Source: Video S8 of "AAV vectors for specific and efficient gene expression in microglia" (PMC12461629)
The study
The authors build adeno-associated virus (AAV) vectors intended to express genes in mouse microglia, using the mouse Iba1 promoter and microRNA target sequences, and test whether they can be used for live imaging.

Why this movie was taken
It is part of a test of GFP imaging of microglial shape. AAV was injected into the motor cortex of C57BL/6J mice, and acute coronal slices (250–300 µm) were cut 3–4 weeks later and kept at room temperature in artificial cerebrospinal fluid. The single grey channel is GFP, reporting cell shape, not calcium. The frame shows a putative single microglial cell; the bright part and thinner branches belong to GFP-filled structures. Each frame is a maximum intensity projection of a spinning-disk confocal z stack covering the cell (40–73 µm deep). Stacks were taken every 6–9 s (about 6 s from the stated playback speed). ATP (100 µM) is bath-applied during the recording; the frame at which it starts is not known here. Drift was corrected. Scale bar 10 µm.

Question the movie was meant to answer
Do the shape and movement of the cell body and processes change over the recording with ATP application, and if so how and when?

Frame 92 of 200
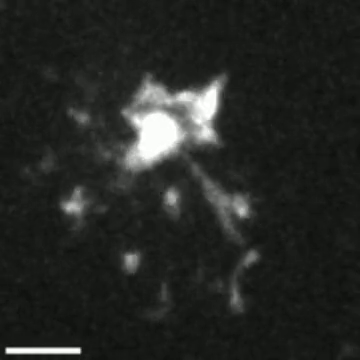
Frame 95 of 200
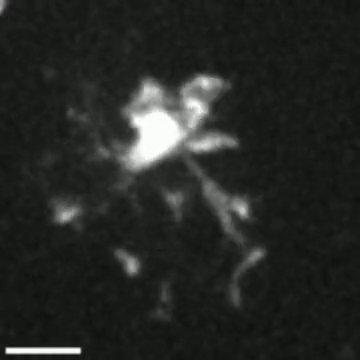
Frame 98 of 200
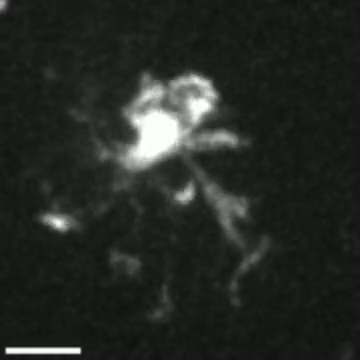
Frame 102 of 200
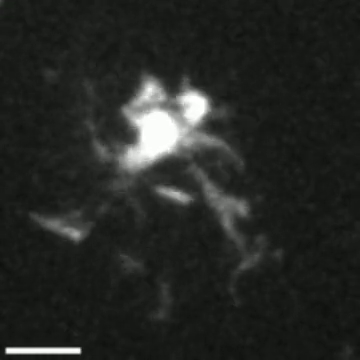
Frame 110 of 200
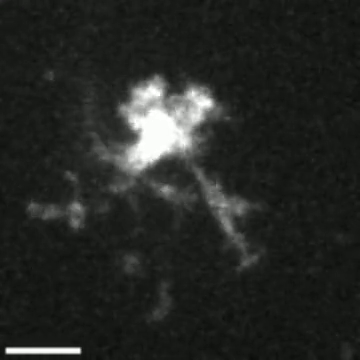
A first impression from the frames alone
The farthest outreach comes during recovery, as a lamella-like swelling gives way to a thin beaded branch. Seen: the distal swelling becomes a spindle at 97-98, a fan with a bright edge at 102-103, and a thin beaded branch at 109. That branch reaches more than 20 µm from the soma, probably the longest visible reach of the movie, some 30 frames after the label vanished. It shortens at 110 and is gone by 114. Thin threads also become visible below the soma at 109-120, while the long process is losing its distal thread. Established: in other work, Gi-coupled purinergic signalling favours large-process extension, whereas raised cAMP favours filopodia with retraction of larger processes, and ATP is broken down to adenosine. Inference: the lamella-to-filopodium switch could mark falling ATP and a rising adenosine/cAMP state, making recovery a distinct phase rather than simple decay.

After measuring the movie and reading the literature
One microglial tip thins out after ATP ends
In one brain immune cell, about three minutes after ATP delivery ended, one swollen tip flattened into a fan and then a short-lived thin branch; similar tip changes occur without ATP, and the cause was not tested.

What was not tested comes first. The claim of a separate recovery phase needs blocked adenosine receptors or ectonucleotidases, a non-hydrolysable ATP or a cAMP sensor, and blinded counts of all processes against their basal rate. None exists in these movies. Only tip shape, timing and reach can be seen.

What is seen. In one process of this cell the ATP-swollen left tip stretches to a spindle at 97-101, opens as a fan at 102-103, breaks up, and becomes a thin branch at 106-109, about three minutes after the label vanished. Skeleton length there doubles, 6.7 to 13.1 um, while peak brightness halves. By 111-114 it is a bright rounded tip again, so this is not a one-way switch.

The reach. The branch at 109 extends 24.7 um, less than the long process at frame 92 (25.9 um). Only a fainter thread at 106, pointing another way and perhaps a different protrusion, reaches 27.6 um, and that lead vanishes at a strict threshold or after smoothing. 'Farthest of the movie' is therefore not secure.

Other movies. One arbour in S9 goes from bulb to fork to thin branch after label end, and one process in S7 does something similar by eye. With this cell that is 3 of 3 ATP projection movies, but one hand-picked process in each. Several results count against a special phase: whole-cell thin length does not rise in S8, and in S7 the thin/thick ratio falls; S9's rise depends on threshold and comes back near frames 290-300, long after washout. S9's farthest point is a bulb, not a thin branch. The one ATP-free movie opened, S5, shows swollen ends becoming branched.

Explanation. A review read here reports that ATP abolishes filopodia and gives bulbous, elongating processes, while cAMP favours filopodia. Loss of ATP should let swellings dissolve and basal branching return, and that suffices. The late timing fits slow washout: left reach climbs smoothly across label end. Chance surveillance is a real rival; adenosine or cAMP is neither shown nor excluded.

Source paper. It reports delayed extension and 'subsequent increased motility'; Figure S5B shows this cell at four times that miss the branch. mmc11 and Figure 6 were not opened, and no calls remained.

Verdict. A real local shape change, a small new instance of known behaviour, and no evidence of a distinct recovery state.

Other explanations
1. Spontaneous surveillance, unrelated to washout: 0.25. For: S5 tip changes without ATP; the late thin rise in S9; the S8 branch lasts only about 106-110. Against: in S8 and S9 these fans and threads follow swellings made after label onset.
2. Adenosine/A2A or raised cAMP makes recovery a distinct phase: 0.1. For: plausible; cAMP effect described; S9 arbour briefly has more thin branch than before ATP (10.4 vs 6.2 um, one threshold). Against: no test; no cell-wide filopodial rise in 0 of 2 cells measured; plain return to basal cAMP predicts the same images. Raised cAMP reduced surveillance and ramification in slices (supplementary legend).
3. Residual ATP in tissue after label end: compatible with the best explanation, about 0.3 as the cause of the late timing. For: left reach climbs from 17 um (frame 41) to 21 (101) across label end, the long process peaks at 92, thick area about 98. ATP concentration in the slice is unknown.
4. Imaging (crisper frames 112-119, projection of a turning sheet, crop edge): 0.05 as a full account. Against: skeleton length doubles at 105-110, mostly before the crisp period. Turning of a sheet in the projection cannot be excluded for the fan.

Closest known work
Nearest opened: PMC7982483 (review). It says Bernier 2019 found ATP via P2Y12 abolishes filopodia and promotes large-process elongation with bulbous tips, while IBMX/norepinephrine gives fewer large processes and more filopodia; Dissing-Olesen 2014 saw bulbous tips with ATP. Same: the two tip states and what drives each. Different: no washout order in the passage read. Left as new: only the time order swelling, fan, thin branch after label end, in few hand-picked processes. Bernier and Dissing-Olesen originals were not read.
PMC6916289 (opened in part): forskolin lowers surveillance and ramification; not washout. PMC5783715 (opened in part): THIK-1 and P2Y12; no washout tip shape in those passages. PMC13296839 (opened in part): ATP pipette, proximal extension with distal retraction. PMC2857828 (opened in part): focal ATP on spinal microglia. PMC2712729 (A2A retraction): unavailable, title only. PMC5380357 (CD39/CD73): abstract only.

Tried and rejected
Whole-cell thin/thick measure: no consistent thin rise in S8, a fall in S7, a threshold-dependent rise in the S9 arbour that recurs late. S7 left reach: unstable, because dim fragments enter the mask; it also stays high (33-40 um) long after washout, so it gives no support for a transient peak. 'Below soma' reach in a check was capped at 22.8 um by the mask edge; replaced by ridge contrast, which cannot tell threads from blobs. The 4 SD threshold gave noise spikes before ATP. My first report put the tip within 4 px of the crop edge at frame 107; that pixel is probably a separate speck, since the visible tip is farther in, so it is withdrawn. S6: single plane, no sequence scored.

